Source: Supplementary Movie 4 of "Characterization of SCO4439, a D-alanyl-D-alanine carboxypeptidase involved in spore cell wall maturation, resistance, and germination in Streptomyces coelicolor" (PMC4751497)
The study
The authors disrupt SCO4439, a gene encoding a putative D-alanyl-D-alanine carboxypeptidase (a cell wall enzyme), in the mycelial bacterium Streptomyces coelicolor, and compare spores and mycelium of wild type, mutant and complemented strains.

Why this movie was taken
It films spores of the SCO4439::Tn5062 mutant into which a copy of the gene with one amino acid change (Leu684 to Pro, called SCO4439*, on plasmid pBRB3*) was introduced. Companion movies show wild type, the mutant, and the mutant with the unchanged gene. Unstained samples, single panel, interference contrast mode on a confocal microscope, so grey levels report no marker. Spores were first incubated 6 h on solid GYM medium, then the agar was inverted into a dish and imaged at 30 °C. Methods state one image every 10 min for 12 h; this file has only 12 frames, so its actual frame interval is unsure. No clock or scale bar is printed.

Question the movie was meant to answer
How do spores of this strain change in size and appearance over time during germination, and what happens around them?

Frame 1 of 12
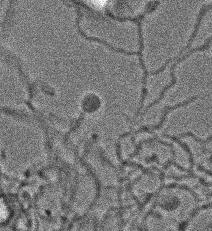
Streptomyces coelicolor grows as branching hyphae, and its dormant spores return to that form by taking up water, swelling and pushing out germ tubes. Turgor drives the swelling, while the peptidoglycan wall must be loosened and rebuilt without bursting. In other bacteria, D-alanyl-D-alanine carboxypeptidases trim the terminal D-alanine from peptidoglycan stem peptides, limiting the donors available for cross-linking. SCO4439 is a putative enzyme of this type. The strain here has the gene disrupted but carries a Leu684Pro copy, so the movie probes whether that altered protein supports normal germination.

After 6 h on GYM medium, the population is already out of step. Some spores must have germinated earlier, because long, curved, branched hyphae thread around the field and form a tangle below. Among them sits one rounded, dark cell, several hyphal widths across, which is probably a spore that has swollen well beyond normal germination size without converting its growth into a narrow filament. A short, thick filament ends close to its lower edge; it could be a germ tube or a neighbouring hypha passing by, and one frame cannot decide. A second, blurred dark body among the lower hyphae may be another swollen spore out of focus. Whether the round cell is still enlarging is not yet known.

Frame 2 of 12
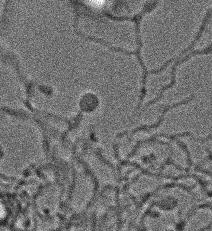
The round cell holds its size and outline over this interval, so it is neither swelling measurably nor bursting. Its wall is containing turgor at this width for now, which suggests that most of the enlargement came before filming, though slow growth could be too small to see in one step. The short, thick filament still ends at the cell's lower edge. That fits a germ tube, but the whole field shifted together, so keeping its place does not prove attachment.

The established hyphae in the open area keep their branch points and curves, as expected, since *Streptomyces* hyphae lengthen at their tips while the wall behind stays fixed. The free end on the right has not clearly advanced either, so this interval may be short or that hypha may have paused. In the lower tangle some hyphae look sharper and others fade, and the blurred body looks flatter. A slight focus change could explain this, so it is not firm evidence of new growth.

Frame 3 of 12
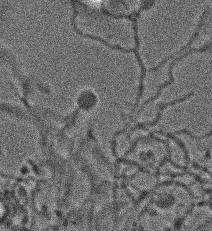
The round cell still holds its width, so its wall continues to bear turgor without visible expansion or lysis. The short filament now meets its lower edge more directly, with little gap. This strengthens the germ-tube reading: the spore may have switched to polarised growth after overswelling, though an overlapping hypha remains possible. The filament has not clearly lengthened.

After allowing for the shift of the whole field, the free hyphal end on the right moves by less than half a hyphal width, too little to count as growth. Either that tip has paused or it extends more slowly than one interval can show.

In the lower tangle, some hyphal segments become clearer while those below the round cell fade. This mixed pattern fits a change in focal depth better than new growth. The second dark body looks rounder again, so its earlier flattening was probably also a focus effect; it may be another swollen spore.

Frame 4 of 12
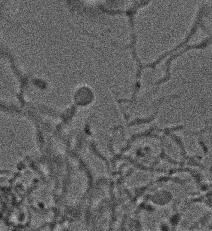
The round cell remains intact and about the same width, so its wall still contains turgor without measurable expansion. Its edge is crisper and its interior paler, but many hyphae changed contrast at the same time, so a shift in focal plane explains this better than loss of cytoplasm. The thick filament can now be followed from the cell's lower edge into a narrower stretch beyond. That continuity strengthens the germ-tube reading: this spore probably did establish a polar growth site, despite its excessive swelling. The extra visible length need not be new growth.

The second dark body resolves into a smooth-edged oval nearly as large as the round cell, which makes a second overswollen spore more likely and suggests that the defect is not confined to one cell. A dark filament touches one end, but attachment is uncertain.

The free hyphal end on the right fades out of focus, and an upper branch vanishes with it, so neither can be scored for growth here. A straight, thin, pale hypha becomes faintly traceable between the round cell and the upright hypha; with so many others changing contrast, it need not be newly formed.

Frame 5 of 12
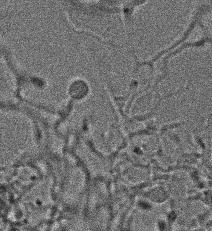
The round cell now looks like one end of a growing filament rather than an isolated spore. The filament narrows to about hyphal width, meets the cell's lower edge with no gap, and leads to a junction with a hypha arriving from the left. This is the best support so far for a germ tube from a swollen spore that has switched to polar growth and probably branched. A hypha crossing at that point, or a ballooned hyphal tip or side branch, would look similar.

The cell body remains intact, round and the same size, so its wall still holds turgor. It does sit almost one hyphal width farther from that junction, while neighbouring hyphae keep their places. The connecting filament may have lengthened or swung, or the changed focal depth may displace a cell lying above or below its neighbours. The second oval keeps its outline but loses contrast.

Thin pale filaments stand out in the open area while the long upright hypha fades along most of its length. The upper one follows the branch that was dark in the first three frames, so it is the same hypha seen from the other side of focus rather than new outgrowth, and the fading upright hypha need not have lysed.

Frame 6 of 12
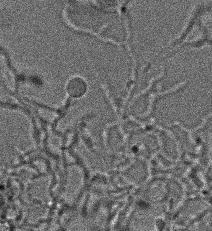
The round cell still keeps its wall intact and its width within measurement error, while its narrow filament remains joined to its lower edge and to the same junction. That persistence through another change of focus favours a real attachment, although it still cannot separate a germinated, overswollen spore from a ballooned hyphal tip or branch.

The upright hypha that faded last time can be traced again from the top of the field into the central cluster, so it had not lysed. The upper thin filament now visibly joins it, and two branches in the open area become distinct. Both follow hyphae that were dark in the first three frames, including the free-ended one on the right, whose tip is at nearly the same place. This is existing mycelium seen at another focal level, and that tip has hardly grown. A short spur on the upper filament, about three hyphal widths long, could be a young branch, where wall synthesis has started at a new site, but it needs to persist.

Where the second oval lay, a rounder, thin-rimmed, pale-centred outline now stands among the crossing hyphae. The second cell may have swollen towards a sphere, but its look changed together with the focus, and looping hyphae could draw the same circle, so neither swelling nor bursting is established.

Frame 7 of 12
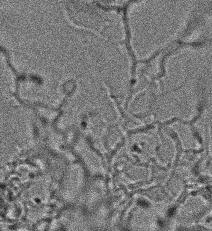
The round cell has very probably lost turgor and collapsed during this interval. Its smooth, dark body, about four hyphal widths across, has given way to a faint, slightly oblong ring about three widths across, still at the end of the filament but displaced to one side. Focus does not explain this well. Other hyphae return to the contrast they had two frames ago, when the cell was full-sized and dark, whereas its body is now no darker than the surroundings. An overstretched wall that failed under turgor would release its cytoplasm and shrink elastically to such a remnant, although no released material is visible. The same abrupt change happens in the companion movie of the unrescued mutant, where a round cell at the end of a filament first swells and then gives way to a smaller outline. Here no swelling preceded it, so the failure was abrupt.

The filament and its junction remain in place, which does not show that they are alive; cross-walls, which *Streptomyces* hyphae form at intervals, could have sealed the filament off.

The upright hypha darkens along its length and links to the network on the right, mostly along traces already present. Focus explains this better than rapid growth. The spur on the upper filament persists faintly, which favours a real branch.

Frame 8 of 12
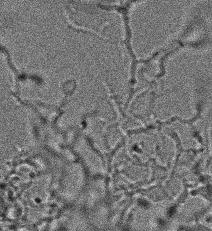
The round cell does not recover its broad, dark body. It persists as a thin, pale-centred ring of the same reduced size at the end of its filament, so the change seen last time was not a one-frame flicker, and the collapsed-cell reading gains support. An emptied wall would look like this, because cross-linked peptidoglycan can keep a cell's outline after turgor and cytoplasm are lost. The ring neither crumples nor shrinks further, and no released material is visible, so the loss of contents is inferred rather than seen. The filament stays joined to it but is fainter, without clear lengthening.

The mycelium keeps its layout, with no definite tip advance: the thin pale hypha rising from the central cluster ends where it did before. Among the hyphae on the right, some links fade while others sharpen, which fits focal depth better than breakage. The small spur on the upper thin filament is still there at the same length, as expected of a real branch that is growing slowly or has paused. At the upper right, a hypha now borders a blurred, pale-centred oval, either a curved hypha or another swollen cell out of focus.

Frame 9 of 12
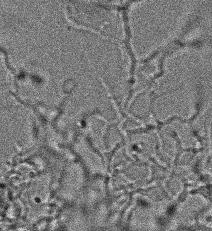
At least one hypha is lengthening at its tip. The thin pale hypha rising from the central cluster, whose end had stayed in place over the previous intervals, now reaches almost one hyphal width farther. The addition lies at the apex and continues the hypha's line, as expected if new wall is inserted there, but a single small step needs confirmation. The free-ended hypha on the right, which bends upward, does not clearly grow: the blurred trace beyond its dark end was already faintly present, so this segment is probably out of focus.

The collapsed round cell stays a thin, pale ring at the same reduced size and its filament fades further, with no refilling, crumpling or visible release of material. Its wall remnant is therefore stable, as expected of cross-linked peptidoglycan that no longer bears turgor.

The pale oval at the upper right now looks open on its far side, bounded by separate hyphal segments. This weakens the swollen-cell reading and favours a fork or curved hyphae. The spur on the upper filament remains faint, with no clear elongation.

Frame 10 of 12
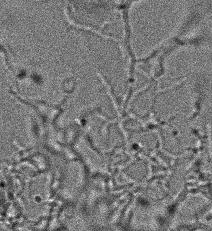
The mycelium continues to extend at a tip, now with firmer support. The pale hypha rising from the central cluster has advanced by roughly another hyphal width beyond its last position while nearby junctions barely moved. Two successive steps in the same direction fit new wall being inserted at a living apex. The upward-bending hypha at the right keeps its end in place, and the stretch linking it to the cluster fades. The spur on the upper filament is clearer but not measurably longer, which supports a real side branch without showing growth.

A long thin filament stands out in the open area to the right of the upright hypha. It lies on the free-ended hypha that was dark in the first three frames and pale in the sixth, with its end in nearly the same place. It is therefore an old hypha back in focus, not a fast-growing branch, and its tip has not advanced since the start. Growth is thus uneven, with one apex advancing while another stands still.

The collapsed cell keeps its small ring with a slightly darker margin, and its filament regains contrast. The focus is now close to that of the sixth frame, when the cell was still broad and dark, so its absence here speaks against a focal cause and for an emptied wall.

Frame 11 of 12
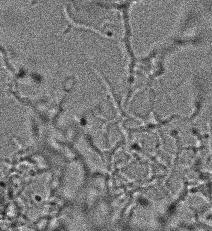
The mycelium keeps extending slowly, and it may be starting a new side branch. The pale hypha rising from the central cluster reaches about another hyphal width farther in the same direction, its third such step, although its tip is faint. The upward-bending hypha at the right can again be traced without a break into the cluster, so its earlier fading was focal.

On the upper thin filament, a short dark stub now projects near the bend, possibly a young branch. The older spur persists at about the same length, so it remains a probable branch. A compact dark spot has appeared on the filament beyond its base; it could be a branch running along the viewing axis or a particle. The old free-ended hypha to the right of the upright one fades from view again, as it has before when the focus changed.

The collapsed cell keeps a ring of about the same reduced size and its attached filament, showing neither renewed swelling nor disintegration.

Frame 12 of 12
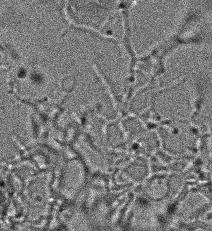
The mycelium is still extending at a tip. The pale hypha rising from the central cluster advances again by about a hyphal width, and its sharper tip makes this the firmest evidence of apical growth in the movie: four steps in a row, after a stretch with no advance. The spur on the upper filament is sharp and points toward the upright hypha, so it is probably a real branch, although clear lengthening is not shown. The dark stub near the bend fades and stays unconfirmed. The old free-ended hypha to the right of the upright one returns with its tip still near its starting place, so that apex has stalled.

The collapsed round cell keeps a faint ring of about the same reduced size and shows no recovery. Among the lower right hyphae, a dark-rimmed circle stands where the second oval first lay. A similar outline showed there in the sixth and tenth frames, at similar focus, so it did not swell within this interval. It may be the second overswollen cell, rounder than at the start, but looping hyphae could look similar.

This strain clearly makes growing mycelium, while the overswollen, collapsing cell resembles the one in the companion movie of the mutant without the gene. The Leu684Pro copy may therefore not fully restore normal germination, though one clear cell is thin evidence.

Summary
*Streptomyces* spores germinate by swelling under turgor, then confining wall synthesis to a tip so that a narrow hypha emerges. Filming began after about 6 h of incubation. If frames are 10 min apart the movie lasts under 2 h; if they span 12 h, they are about an hour apart.

Much of the population was already branched mycelium in frame 1. Among it, one round cell, about four hyphal widths across, kept its size through frame 6, apparently carrying a germ tube. In frame 7 it gave way abruptly to a pale-centred ring about three widths across, displaced to one side, which persisted to the end. Neighbouring hyphae show that the focus in frames 7 and 10 was close to that in frames 5 and 6, when the cell was broad and dark, so collapse is much likelier than a focal effect. Meanwhile one hyphal tip, stationary from about frame 5 to frame 8, advanced about one hyphal width per frame between frames 8 and 12, while another free tip stayed near its frame 1 position. Most other hyphae that seem to appear or vanish are existing ones changing contrast with focus.

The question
The movie answers this partly. At least one presumed spore, and perhaps a second (the oval in frame 4), had swollen far beyond hyphal width, yet neighbours had formed ordinary branching mycelium. The enlargement of the round cell was missed: it was already large in frame 1 and did not measurably grow through frame 6. Its loss of a dark, smooth body and its smaller outline from frame 7 point to collapse, although no released material is visible.

The companion movies help. Spores of the wild type and of the mutant with the unchanged gene swell to roughly two to three hyphal widths and then send out germ tubes. In the mutant, a round cell on a filament grows to about 1.5 times its starting diameter and then abruptly gives way to a smaller outline. Loss of SCO4439 is reported to increase peptidoglycan cross-linking and cause notable spore swelling (PMC12402492). The cell filmed here resembles the mutant, so incomplete rescue by SCO4439* is plausible, but one clear cell and one doubtful one cannot establish how often it fails.

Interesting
1. The second swollen body may have rounded up. It is an oval through frame 5, and a rounder, thin-rimmed circle lies at the same place in frames 6, 10 and 12. Confidence is low, because the outline changes with focus and looping hyphae confuse it. Z-stacks with a membrane dye would measure its volume.

2. An overswollen spore may still establish polarity. The round cell's filament stayed attached through several focus changes, and the mutant's swollen cell also sits on a filament, suggesting that isotropic wall expansion and tip growth can be uncoupled. Confidence is moderate; a ballooned hypha is the main alternative. Filming from dormancy with DivIVA-GFP and a fluorescent D-amino acid would show origin and growth sites.

3. Local wall failure may spare the mycelium. The filament remained after the round cell collapsed, perhaps sealed by a cross-wall, and a hypha elsewhere in the field began to advance later. Confidence is low, since persistence does not prove life and no link between the two is visible. Propidium iodide with a membrane dye would test this, and osmotic support should reduce collapse if turgor causes it.

